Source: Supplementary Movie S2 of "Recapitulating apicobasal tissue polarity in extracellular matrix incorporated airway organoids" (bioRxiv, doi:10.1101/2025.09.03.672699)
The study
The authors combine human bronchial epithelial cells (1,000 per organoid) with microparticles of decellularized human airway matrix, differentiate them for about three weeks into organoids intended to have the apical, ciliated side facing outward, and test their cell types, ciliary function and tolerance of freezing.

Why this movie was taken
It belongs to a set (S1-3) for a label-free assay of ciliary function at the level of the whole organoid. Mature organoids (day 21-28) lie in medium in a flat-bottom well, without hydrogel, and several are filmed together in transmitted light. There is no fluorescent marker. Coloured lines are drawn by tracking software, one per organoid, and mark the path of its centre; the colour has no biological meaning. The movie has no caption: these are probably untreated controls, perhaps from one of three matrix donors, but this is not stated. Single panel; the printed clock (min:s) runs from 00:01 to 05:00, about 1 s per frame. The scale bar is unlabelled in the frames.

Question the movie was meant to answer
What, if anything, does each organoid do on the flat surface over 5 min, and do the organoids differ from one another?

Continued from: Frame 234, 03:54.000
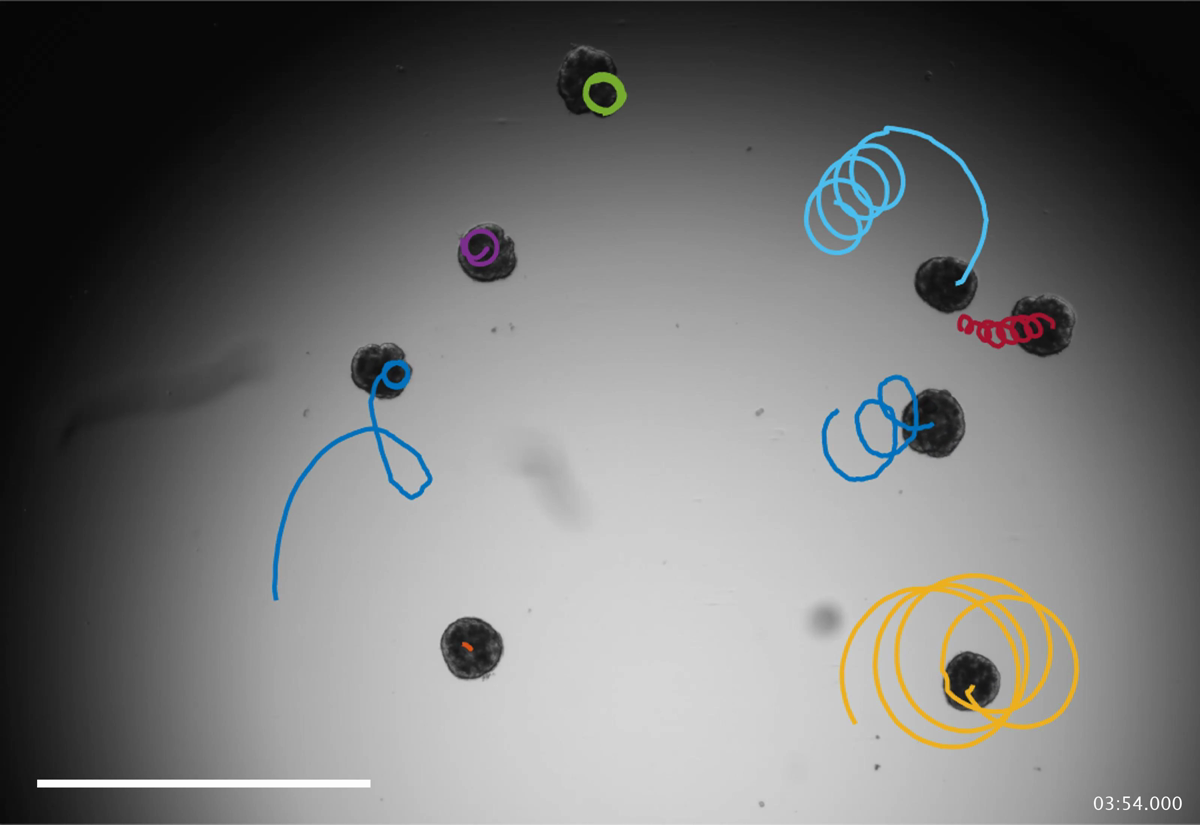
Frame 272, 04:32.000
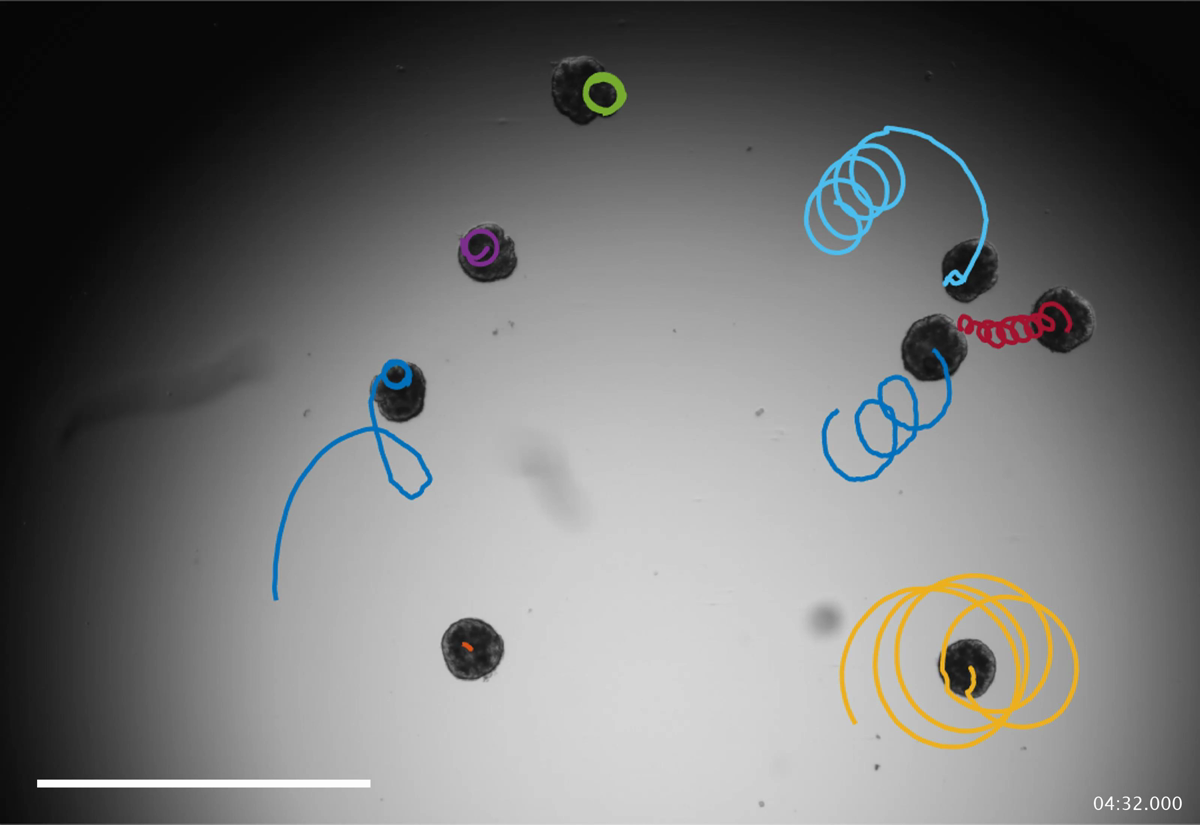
The clockwise spinner and the slower counterclockwise traveller give the strongest evidence against a shared decline in ciliary drive. The spinner turns through a whole revolution in 38 s, nearly its rate at the start. The traveller covers about one and a quarter diameters, near its usual pace, on a wide arc from rightward to upward and slightly back. The formerly straight organoid also keeps circling clockwise on its small ring, completing well over half a lap. Cooling of the medium is therefore unlikely to explain the other stalls, which look local.

The fastest organoid stays near its stopping point, creeping only about a quarter-diameter, but its body pivots slowly counterclockwise by roughly another 55°, opposite to its earlier turning. This is no longer a brief snag: floor contact that leaves the body able to pivot fits the abrupt stop, and some ciliary torque may persist, though a weak current or weakened beating in this one body is not excluded.

The tight clockwise turner first lingers, then hooks clockwise and picks up pace as its outline goes from round to oval, which supports a roll re-exposing propulsive cilia. It remains separate from the approaching traveller, though fluid coupling is possible. The ring-follower barely creeps, and the cleft-bearing rotator and the nearly motionless organoid stay put.

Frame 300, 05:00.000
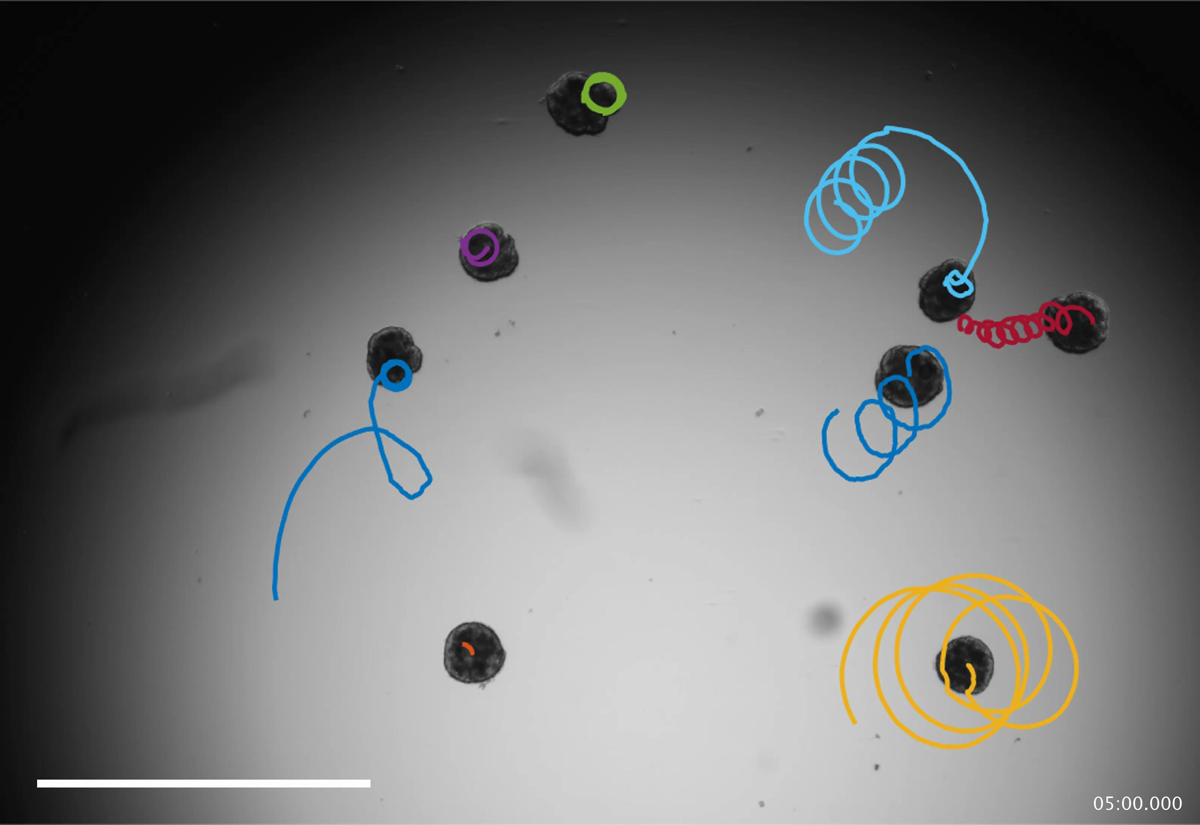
The organoids end the movie still driven mainly by their own cilia, and every one still clearly moving keeps its turning sense. The tight clockwise turner, held up twice earlier, now turns through about a half-turn on a small loop in 28 s. That is roughly two-thirds of its original turning rate at about half its original speed, so both torque and net push have recovered only in part, as expected if a rolled body places different ciliated patches against the floor. The slower counterclockwise traveller passes it without visible contact, slows somewhat and curls back downward.

The formerly straight organoid completes roughly another half-lap of its small ring, the spinner adds a hook and a wider arc, and the ring-follower creeps on. The fastest organoid and the cleft-bearing rotator remain held; since its stop the fastest has pivoted counterclockwise by almost a quarter-turn. My "motionless" organoid stirs again, turning about 20° clockwise in these 28 s; over 5 min it has turned about 70° and crept about a fifth of its diameter. A feeble ciliary torque or weak flow could explain that.

Unequal, shifting travel thus distinguishes the organoids; floor contact probably contributes alongside ciliary output, so path length alone cannot rank ciliary function.

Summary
Each organoid is a ball of airway epithelium around a dense core. Multiciliated cells on its surface probably push against the medium and floor, so the body moves by their summed force. At this scale viscosity stops coasting: unbalanced strokes give travel, off-centre strokes give turning, and cancelling strokes give neither.

Seven of eight organoids clearly travelled or spun, four clockwise and three counterclockwise; the eighth turned only about 70° clockwise in 5 min. By 00:09 the fastest moved about one diameter per 8 s, and one organoid already spun almost in place. By 00:43 several paths were closing, as expected of body-fixed push and torque. The balance then shifted individually. The cleft-bearing rotator stalled from about 00:55, losing travel and turning together. The formerly straight organoid slowed to under a third of its best pace by 01:17, sped up briefly around 01:56, then slowed and circled tightly. The ring-follower faded from about 02:25. The tight clockwise turner halted around 02:35 and again near 03:40, with partial recovery. The fastest stopped near 03:44 and then pivoted slowly counterclockwise, the only reversal. Five of seven thus ended slower than they began, while the spinner and the slower counterclockwise traveller nearly kept their pace. That argues against a uniform decline such as cooling; rolling, growing floor contact or altered beating remain possible.

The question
The movie answers this clearly for behaviour and partly for cause. Most organoids move, and they differ strongly: one circles widely, one spins with slow drift, others loop tightly or curve, and one hardly moves. The frames at 00:09 and 00:34 show unequal speeds and opposite turns; 01:37 and 02:45 show repeated loops beside stalled bodies; 05:00 shows the full paths. Opposite, persistent turning favours cilia over flow as the main drive. In other work, airway spheroids with immotile cilia (CCDC39 mutants) show limited motility on flat surfaces, and most ciliated ones travel in progressing spirals (PMC12467051). Here beating itself is not resolved and no cilia-blocked control is shown, so a stall cannot be read as ciliary failure, nor donors or conditions compared.

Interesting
1. Turning and travel separate. The spinner and the tight turner took similar times per early loop, yet the turner travelled several times farther. In the formerly straight organoid, travel fell by more than half between the first and last minute while body turning rose from about 2.4 to 6° per s. Rotation may reveal ciliary output that path length misses. The observation is firm, the cause less so. Mapping cilia and near-surface bead flow on the same organoids would test it.

2. Four organoids on one side of the field, turning in both senses, shift their circling centres in roughly the same direction, by about a third to two-thirds of a diameter per minute. A drifting speck near two of them moves the same way but several times more slowly, and specks elsewhere move in other directions, so a uniform current is unlikely to be the whole cause; tilt, local or mutual flow could add to self-propulsion. Confidence is moderate, because the ring-follower hardly drifts. Passive beads, cilia-inhibited organoids and rotating the plate would test it.

3. The fastest stalls over the same fixed speck it crossed when it jogged a lap earlier, then pivots backwards by nearly a quarter-turn. This suggests a sticky floor site that holds the body without locking it. Confidence is low to moderate, from one organoid. Non-adhesive coating, gentle dislodging, and high-speed imaging of beating during a stall would separate adhesion from ciliary failure.

